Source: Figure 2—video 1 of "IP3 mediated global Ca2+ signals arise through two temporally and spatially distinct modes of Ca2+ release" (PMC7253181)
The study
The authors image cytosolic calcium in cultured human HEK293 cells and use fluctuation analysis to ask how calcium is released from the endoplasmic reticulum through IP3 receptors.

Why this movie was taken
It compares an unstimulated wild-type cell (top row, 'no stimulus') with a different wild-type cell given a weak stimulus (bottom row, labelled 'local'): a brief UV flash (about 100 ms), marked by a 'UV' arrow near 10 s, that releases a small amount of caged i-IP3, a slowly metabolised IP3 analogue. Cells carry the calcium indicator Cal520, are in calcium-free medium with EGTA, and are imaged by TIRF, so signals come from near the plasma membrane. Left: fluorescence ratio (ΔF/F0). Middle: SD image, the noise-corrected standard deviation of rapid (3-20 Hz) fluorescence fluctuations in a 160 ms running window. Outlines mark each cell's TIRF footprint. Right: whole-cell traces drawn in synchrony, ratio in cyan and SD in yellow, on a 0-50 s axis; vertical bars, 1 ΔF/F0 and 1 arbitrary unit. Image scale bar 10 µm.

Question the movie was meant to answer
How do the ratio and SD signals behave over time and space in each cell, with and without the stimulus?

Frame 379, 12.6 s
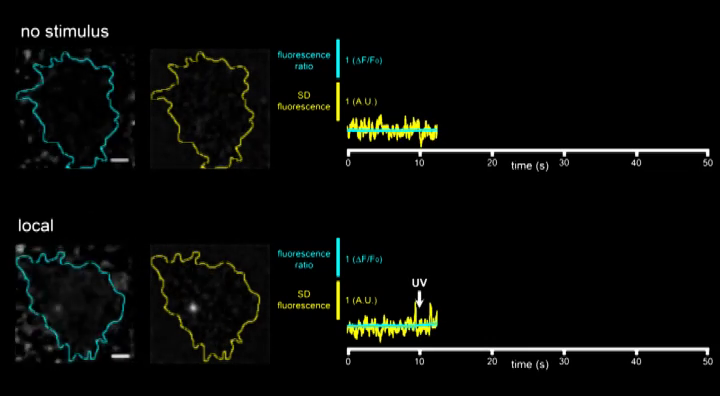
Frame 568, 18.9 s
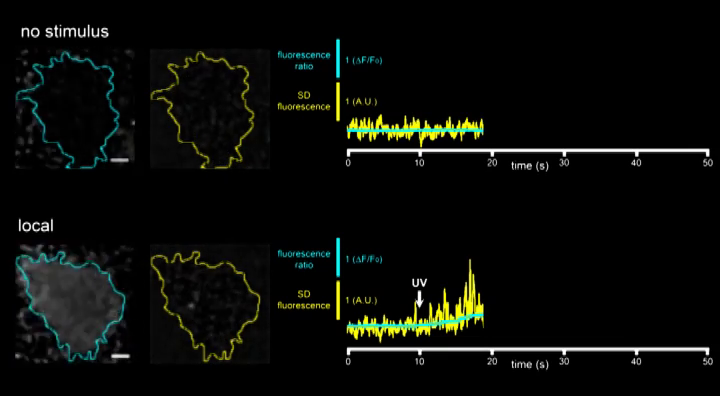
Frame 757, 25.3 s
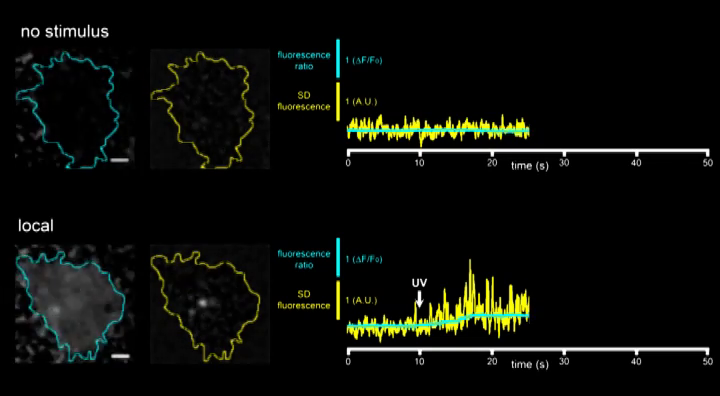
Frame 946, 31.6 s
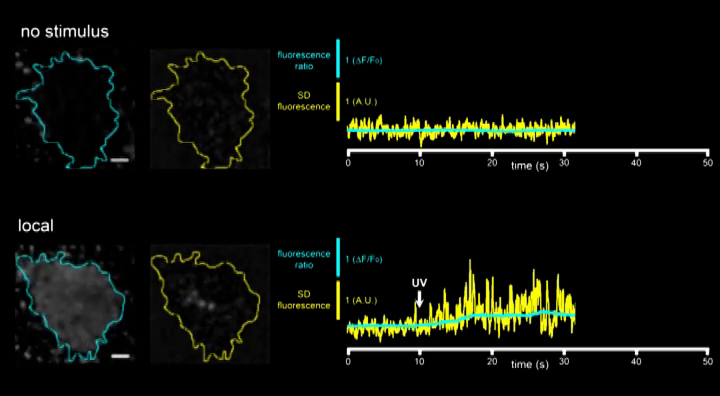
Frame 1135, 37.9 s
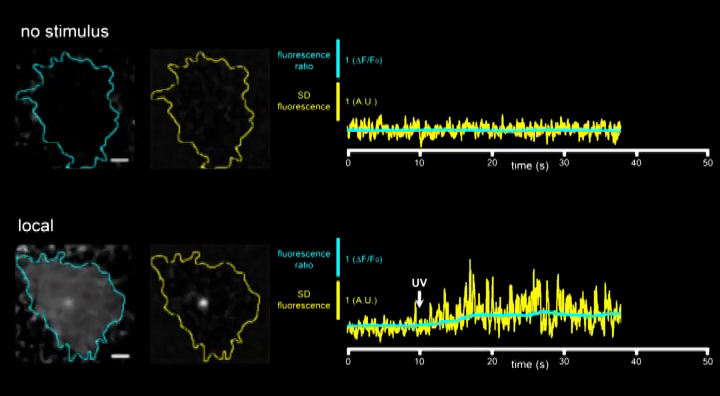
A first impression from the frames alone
Cytosolic calcium stays high while puff flicker collapses. Seen: the SD falls to about its pre-flash level near 27 s (apart from a spike near 27.7 s), and the SD images at 27.1 and 28.6 s show no strong hot spot. The ratio nevertheless stays near its maximum, the footprint glows broadly, and the ratio takes several seconds to ease back. Known: a rapid-fluctuation measure is insensitive to steady or unsynchronised release. Inference: either slow clearance stretches calcium from the 26 s bout, or a smoother, non-puff mode of IP3-receptor release (scattered receptors, or release deeper in the cell) supports the diffuse signal. The second option would mean that local puffs are not the only source of the global rise.

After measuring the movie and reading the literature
Calcium stays raised through brief puff lulls
In one weakly stimulated cell, calcium stays raised during gaps of about half a second in its local release flashes; calcium removal is too slow to show in so short a gap, yet the level falls less than resolved flashes predict, a hint (not proof) of the smooth release that the paper already describes for larger signals.

The tests that would settle this claim (clearance in this very cell, ER calcium, deep imaging of weak responses) cannot be run on these files. The test that could be run gave a mixed answer, in one cell.

After a weak pulse of i-IP3 the cell fires puffs for 40 s on a calcium rise of about 0.3 dF/F. After a strong bout at 25-26.85 s the flicker falls from 3.7 grey units of excess to 1.2 and then 0.55, in two gaps of about 0.7 and 0.5 s split by a visible puff; strong puffing is back by 29.2 s. The ratio falls only from 66 to 58 over 26.9-28.9 s, over the whole footprint. The unstimulated cell is flat. So the observation is real, but shorter than described.

Staying high is not itself surprising. The paper measured clearance at 0.22-0.32 /s, a time constant of 3-4.5 s. The puff signal convolved with that clearance gives R2 of 0.91-0.93 for the whole trace, and 0.29-0.46 after 17 s, better than constant flux and than all 400 time-shifted versions.

That model is incomplete. Of 7 lulls, each 0.3-0.6 s, calcium ended above the puffs-only prediction in 6 or 7, and resolved puffs account for roughly 10-45% of what held it up. Calcium also rises from 44 to 59 at 34-38 s, where the model stays at 44-46. Other results go the opposite way: at 40-42 s puffing is high while calcium falls, only 4-6 of 15 two-second windows lie above prediction, and adding a steady diffuse flux barely helps. The stated refutation is therefore not met: one clearance rate does not reproduce every feature. Nor is smooth release shown: small events, deeper release or calcium spreading from the bout could supply the rest.

The broad idea is the source paper's headline, supported there by ER depletion, flux calculation and light-sheet imaging of strong responses, and visible in the three other movies opened. Figure 2B plots this cell and dip, without comment on lulls in the passages read. The paper's second local example has sharp puffs and hardly any ratio rise, which warns against generalising. What would be new is only that smooth release also works during puff-level stimulation. It would need the raw data of the paper's seven local cells, with clearance measured in each.

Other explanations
The unresolved supply could be any of these; they are not exclusive.
1. Diffuse, non-puff IP3-receptor release (about 35% as a real contributor here). For: the lull excess in 6-7 of 7, the 34-38 s rise; the paper shows this mode in strong and ER-depleted responses. The flux-SD regression intercept excludes zero in 3 of 4 versions, but not at 0.22 /s with mean SD (-2.2 to 9.9). Against: a constant diffuse term does not improve the fit; 4-6 of 15 windows only are above prediction.
2. Puffs or release deeper than the TIRF layer, or calcium spreading in from the previous bout (about 35%). For: right side still rising while the upper left falls, core-weighted 37 s hump. Against: light-sheet images of two cells and plots from eight show quiet interiors at the peak, but only for strong responses.
3. Small or single-channel events below the SD noise (about 35%). For: the mean SD excess stays above zero in all 7 lulls, 0.35-1.47 grey. 
4. Slower clearance in this cell (about 25%). Against: 0.05-0.1 /s fits the whole trace worse (R2 0.51-0.78), and the paper's per-cell range is 0.3-0.6 /s. For: in 3 of 7 lulls decay was 0.06 /s or less while positive, but in 3 others the ratio rose or was flat, which no clearance rate explains.
5. Artefact: display, focus or noise subtraction (about 7%). Image and trace agree, Figure 2B shows the same dip. Lulls were selected on low SD, which biases SD-based predictions downward somewhat.

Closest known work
PMC7253181 (source, opened): nearest. Same idea, method and proposed clearance test, on global responses of several dF/F. What differs: a 0.3 dF/F 'local' response. PMC8302619 (opened): says it is unknown whether spreading signals recruit only puffs or other receptors too, and finds that both puffs and global signals need KRAP; no lull analysis in the passages read. PMC5702060, PMC6127726 and PMC9971896 (abstracts only): puffs in HEK cells by TIRF; abstracts do not treat calcium between puffs. The Piegari simulation paper cited by the source was searched for and not found.

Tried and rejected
First masks failed, were striped or leaked outside the cell; a check numbers are discarded and a check is used only for the flat control. Column readings of other movies' plots had contaminated baselines and were replaced by image measurements. Note that displayed SD images in strong responses do not return to zero (4-10 grey), unlike the plotted, corrected traces. Constant flux alone and slow clearance fit worse. Smoothed flux curves leak the bout into the lull. My first draft called clearance plus resolved puffs nearly sufficient; counting all lulls showed that this was too strong.

